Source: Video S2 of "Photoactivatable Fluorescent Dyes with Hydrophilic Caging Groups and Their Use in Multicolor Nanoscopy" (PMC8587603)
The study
The authors make fluorescent dyes masked by water-soluble caging groups that UV light removes, and test them in fixed and living cells.

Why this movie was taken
To test a caged HaloTag ligand in live imaging. Living U2OS cells stably express vimentin (an intermediate filament protein) fused to HaloTag. HCage 580-Halo (500 nM) is in the medium and is activated with confocal UV light. Uncaging yields 580CP-Halo, a known live-cell dye that brightens on binding HaloTag. One panel; colour appears to code intensity (dark blue low, yellow to red high), though no key is given. A magenta square in some frames probably marks the activation site; the text does not explain it. The printed clock runs from -40 to 280 s, about 20 s per frame; zero is presumably activation. No scale is given.

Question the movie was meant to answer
Does fluorescence in the cells change around UV activation of the dye in the medium, and if so where and how fast?

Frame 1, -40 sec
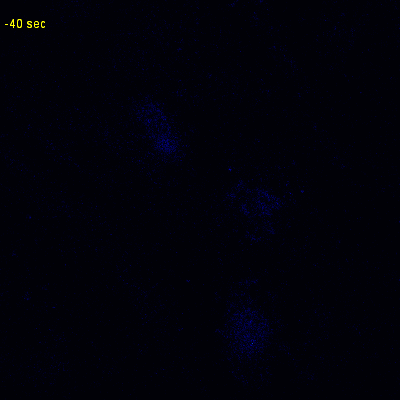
These are living U2OS osteosarcoma cells, each carrying a vimentin network tagged with HaloTag. Vimentin assembles into flexible intermediate filaments that typically cage the nucleus and spread toward the cell edge, helping the cell resist deformation and position its organelles. HaloTag, a modified bacterial dehalogenase, forms a permanent covalent bond with a chloroalkane ligand, so a dye that reaches it stays on the filament. Here the ligand in the medium is masked. UV should remove the cage and release 580CP-Halo, which brightens once HaloTag holds it. The test is therefore whether light can switch on labelling, and whether the signal stays at the lit site or spreads. Spread would require freed dye to diffuse, cross membranes and bind. Caged ligand already inside a cell would instead light up in place, but that is unlikely to contribute much: the authors report with another movie of the paper that HCage ligands hardly cross an intact cell membrane, leaving only slight staining they attribute to endocytosis.

Forty seconds before activation, the cells are almost dark, as expected if the cage holds. Three diffuse, compact ovals, probably the nuclei of separate cells, rise slightly above background only after brightening, and no filaments resolve. Vimentin is normally kept out of the nucleus, so this weak signal is more likely autofluorescence or residual emission from dye taken up nonspecifically than labelled filaments; one frame cannot separate these. It sets the baseline for any later rise.

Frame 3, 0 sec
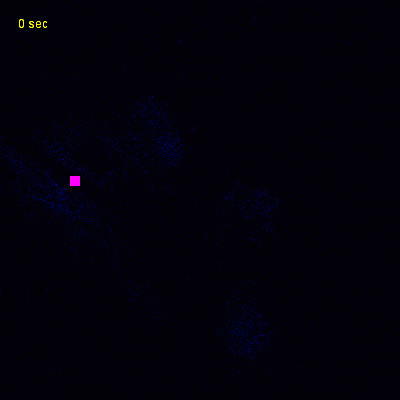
The cells bordering the activation site have begun to light up, most simply because UV has released 580CP-Halo and their vimentin-HaloTag is starting to capture it. Forty seconds earlier these cells were barely above background; the frame in between, at -20 s, is blank, so the moment of onset itself is not recorded. Now two broad bands of cytoplasm flank the marked square, and weaker signal reaches toward the upper cell's existing patch. The two more distant cells have not brightened. Their baseline patches, and the upper cell's, have instead dimmed by about a third, probably through bleaching or a small change in focus or detection during the unrecorded interval. The rise is therefore local, against a general fall elsewhere, rather than a drift in background.

The square lies in a dark gap, probably medium between cells, and the gap stays dark while the cells beside it brighten. That fits a dye that is dim when free and gains fluorescence once held by HaloTag. A small molecule can diffuse tens of micrometres within seconds, so entry from the medium is plausible. Stray UV acting on ligand already inside these cells would look similar, though little is expected there because the caged ligand crosses membranes poorly. The signal is still too weak to resolve filaments, so binding to vimentin remains an inference.

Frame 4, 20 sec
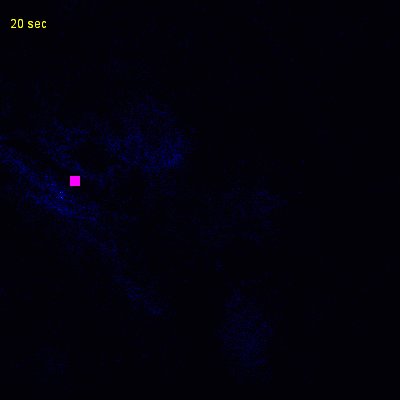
The cells beside the activation site keep gaining signal, probably as more 580CP-Halo crosses their membranes and is captured by vimentin-HaloTag. In these 20 seconds the cytoplasm on both sides of the marked square brightens. The strongest signal lies in the lower cell's band close to the square, and a fainter strip is now clearer along that band away from it. The upper cell's patch also strengthens, while the two more distant cells change little. This gradient is what a local dye source would produce, with nearby tags receiving more ligand first.

A gradual rise fits delivery and binding, since uncaging ligand already bound in place should stop when the UV stops. The square is still displayed, however, so exposure may be continuing and stray UV remains possible. The gap between the cells stays dark, so little bright free dye accumulates there. Filaments are still unresolved, leaving vimentin binding an inference.

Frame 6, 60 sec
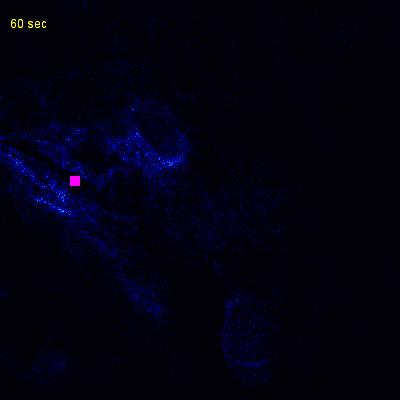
The labelled protein is now taking on the layout expected of vimentin, as captured 580CP-Halo builds up in the cytoplasm but largely not in the nucleus. In the upper cell, signal gathers from 40 s into a crescent around a dimmer oval, almost certainly the nucleus, and it strengthens by 60 s. In the lower cell beside the square, a thin bright line sharpens within the band, probably a bundle of vimentin filaments. Vimentin commonly cages the nucleus, so this pattern makes binding to the tagged filaments more convincing, though single filaments remain unresolved.

The distant lower cell now gains a faint rim around its oval, later and weaker than the cells near the square. This delay favours freed dye spreading outward, although continuing stray UV could mimic it. The rim encloses that cell's baseline patch, which supports placing the patch over the nucleus. The patch itself barely brightens while the rim grows, so it was not mainly labelled vimentin.

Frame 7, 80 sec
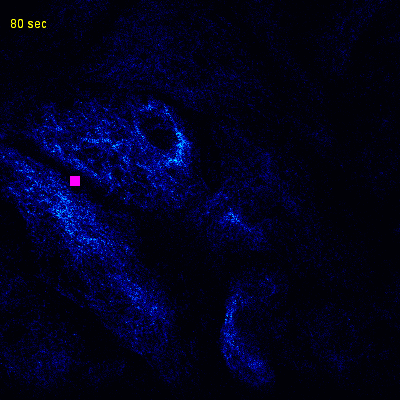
Labelled vimentin comes into much clearer view within these 20 s, but most of the jump is probably a shift of the focal plane rather than a burst of dye capture. Every cell brightens at once, about twofold to threefold beside the activation site and threefold or more in several remote cells, whereas the near cells had been gaining a small, steady amount per frame up to 60 s. At the same moment the upper cell's nuclear outline shrinks and the distant cell's rim becomes a filled crescent. A local source would not be expected to favour the remote cells suddenly in this way, so labelling had probably already reached them and is now better sampled.

In this plane the upper cell's cytoplasm holds a coarse mesh around dark holes, and signal closes into a ring around its nucleus. That is the layout expected of a vimentin network, with the holes probably occupied by organelles or vesicles. The lower cell is bright along its length, a cell farther away shows a patch, and remote cells are faintly outlined. Signal still falls off with distance, as expected if freed dye spreads from the site, while the gap between cells stays dark. The bright line I called a likely filament bundle at 60 s is not recognisable now, so that identification is weaker.

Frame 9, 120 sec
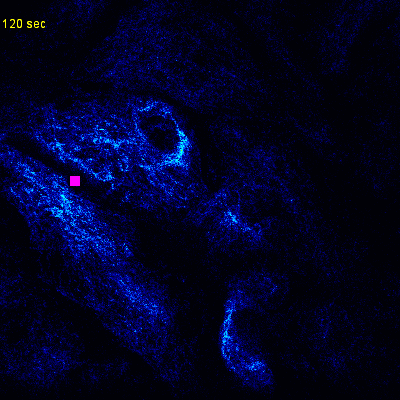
The cells keep capturing 580CP-Halo, and the pattern within each cell increasingly reflects where vimentin is dense. In the upper cell the same strands strengthen step by step from 80 to 120 s, along the edge facing the gap, through the cytoplasm and around the nucleus. The nuclear outline now holds steady, so this gain is more likely real accumulation than refocusing. The labelled structures stay in place, as expected for dye covalently held on a slowly moving network, and fine streaks begin to show along the lower cell's long axis.

The upper cell's brightest cytoplasm lies on the far side of its nucleus from the square, so freed dye probably spreads through a cell quickly compared with its supply. The distant crescent-shaped cell also outshines dimmer cells nearer the site. Distance alone therefore does not set brightness; vimentin-HaloTag level, cell thickness and focus probably matter too. The faint outlying cells gain little in absolute signal, but in proportion several gain a third or more, at least as much as the two near cells (about a quarter to a third). Freed dye reaching them would explain this, as would the focal plane still settling at 100 s.

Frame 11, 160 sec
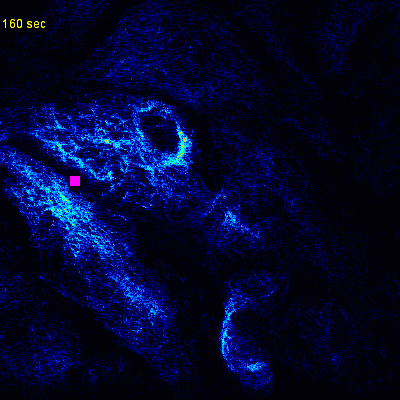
The two cells beside the activation site are still capturing 580CP-Halo with no sign of a plateau, so many of their vimentin-HaloTag sites are probably still empty and freed dye is still arriving. Signal climbs at both 140 and 160 s, and the upper cell's strands join into a clearer mesh that runs up to the nuclear ring, while the nucleus stays dark. The lower cell resolves into fine streaks along its long axis, densest next to the square. These streaks are probably vimentin bundles aligned with the elongated cell, which strengthens the case for filament binding.

In absolute terms the other cells gain much less. In proportion the contrast is milder: the two near cells rise by about 40%, the faint outlying cells above and to the side by about 30%, and the distant crescent-shaped cell by only about 20%. Weaker absolute gain far away fits a local source, but similar proportional gains would also arise if distant cells simply carry less tag or are thinner in this plane. With the square still shown, continued uncaging and stray UV both remain possible.

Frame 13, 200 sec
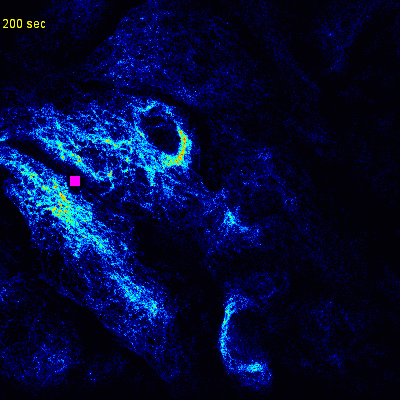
All the labelled cells gain signal by 200 s, and neither the supply of freed dye nor the vimentin-HaloTag sites near the activation site appear exhausted. The rise is modest at 180 s and about twice as large at 200 s. The larger step occurs in the same frame in every cell, by about a fifth beside the square and about a tenth to a quarter farther out, so part of it is probably refocusing or detection rather than faster capture. Signal is highest in the lower cell next to the square and along the upper cell's nuclear rim facing away from it. Both were already rich in signal, as expected if dye fills a largely stable network in proportion to local tag density. The upper cell's nucleus and the gap stay dark, so unbound dye still adds little visible signal.

The small patch farther away now seems to border a dark oval edged by faint spots. It is probably perinuclear vimentin in a poorly labelled cell, with the oval its nucleus. The distant crescent's bright arc changes little, while the outlying cell above gains about as much in proportion as the near cells although it remains much dimmer. Labelling is therefore still strongest near the site, but stray UV is not excluded.

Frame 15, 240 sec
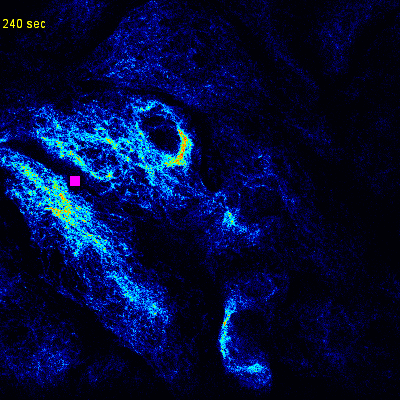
The cells are still capturing 580CP-Halo, with a pause in the two beside the activation site that need not be biological. In these two, signal barely changes by 220 s and rises modestly by 240 s, mostly in the upper cell's mesh and nuclear rim; the lower cell's densest region is little changed. The pause directly follows the unusually large step at 200 s, which every cell shared. Taken from 180 to 240 s together, the lower cell gains at nearly the same average rate as it did from 80 to 160 s. The simplest reading is that a frame-to-frame change in focus or detection exaggerated the 200 s value; falling supply, filling of HaloTag sites or bleaching are not needed to explain it, though they are not excluded.

Meanwhile the distant crescent brightens along its nuclear side, thin strands are faintly visible beyond its upper end and around the dark oval of the poorly labelled cell, and the outlying cell above shows fine streaks. These farther cells gain roughly 10 to 20% over the 40 s, proportionally more than the lower cell beside the square. Freed dye spreading outward would explain this, though slow stray uncaging would too. The upper cell's main strands and dark nucleus persist, as expected for dye held on a slowly moving vimentin network.

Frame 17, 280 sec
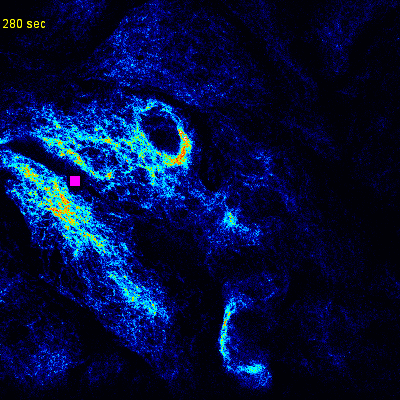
The two cells beside the activation site are still capturing 580CP-Halo as the recording ends, so their pause at 220 s was not saturation. The lower cell's densest bundles near the square brighten by 260 s and again by 280 s, and the upper cell gains along its gap-facing strands and nuclear rim. Supply and empty HaloTag sites therefore probably both remain.

The distant crescent's bright arc is nearly steady, and the faint strands beyond it and around the poorly labelled cell's nucleus hold or gain slightly. Labelling there has become slow but is not being lost, which argues against strong bleaching or dye leaving the network. Slow supply at a distance or fewer open tags could both explain the small gain.

Overall, fluorescence is already rising beside the site in the first usable frame after the baseline, and it builds over minutes, strongest near the site. The clearest sign of a local source is the first minute, before the probable focus change. After 80 s most cells gain in similar proportion, roughly twofold to threefold by the end. The persistent mesh, dark nucleus and dark gap fit local uncaging, diffusion into cells and capture on vimentin. Without an unactivated or tag-free control here, stray UV and nonspecific binding remain possible.

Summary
These living U2OS cells carry vimentin fused to HaloTag, which bonds covalently to a chloroalkane dye. Before activation (-40 s) they show only weak patches, probably nuclear, and no filaments; the -20 s frame is blank. By 0 s the cells bordering the marked square brighten while the baseline patches dim by about a third, probably as UV frees 580CP-Halo in the medium and nearby cells take it up and bind it. By 60 s the signal takes on a vimentin-like layout. At 80 s every cell jumps in brightness together, most likely because focus shifted, revealing a cytoplasmic mesh and a ring around a dark nucleus in the upper cell. From 80 to 280 s this mesh strengthens largely in place, and the lower cell resolves into streaks along its long axis. A larger step at 200 s, shared by all cells, and a pause at 220 s in the near cells are probably fluctuations in focus or detection, since the gain then continues. More distant cells label more weakly, though one forms a bright perinuclear crescent. The dark gap and nucleus suggest that unbound dye adds little visible signal.

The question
Partly answered. Fluorescence clearly rises around activation: comparing -40 s with 0 and 20 s shows the first gain beside the square, although the blank -20 s frame hides the exact onset. The frames at 120, 200 and 280 s show a build-up over minutes without a clear plateau. The signal is cytoplasmic, perinuclear and filamentous, mostly in the two cells flanking the square and weaker farther out. That supports local uncaging, diffusion and capture on vimentin. The best evidence for a local source is the first 60 s; after 80 s most cells gain in similar proportion, about twofold to threefold. Caged ligand already inside cells is an unlikely source, because the authors report that HCage ligands hardly cross intact membranes. Stray UV freeing ligand in the medium farther out is not excluded, and no unactivated or tag-free control is shown here. A companion movie of mitochondrially tagged cells uses a similar square beside the cell, where labelling starts, so the square very probably marks the irradiated spot. The exposure duration, the absence of a scale and the probable focus change prevent measuring a spreading rate.

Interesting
First, all three patches at -40 s overlie ovals that later appear dark within labelled cytoplasm, so the pre-activation signal probably comes from nuclei. It fell by about a third by 0 s. It could be autofluorescence or caged dye retained there, partly bleached or less well focused. I am fairly sure of the position, not the cause. A DNA stain and cells without dye would test it.

Second, perinuclear vimentin looks lopsided: the upper cell's rim is densest on the side away from the square, and the distant cell has a one-sided crescent. This could reflect a vimentin-rich region near the centrosome, or just the optical section. I am moderately sure; z-stacks with a centrosome marker and a saturating HaloTag dye would test it.

Third, the crescent outshines dimmer cells nearer the square, so cells may differ in vimentin-HaloTag level or dye uptake. I am sure of the difference, unsure of the cause. Later saturation with a spectrally distinct HaloTag dye would reveal unfilled tags, and total tag could be measured by antibody.

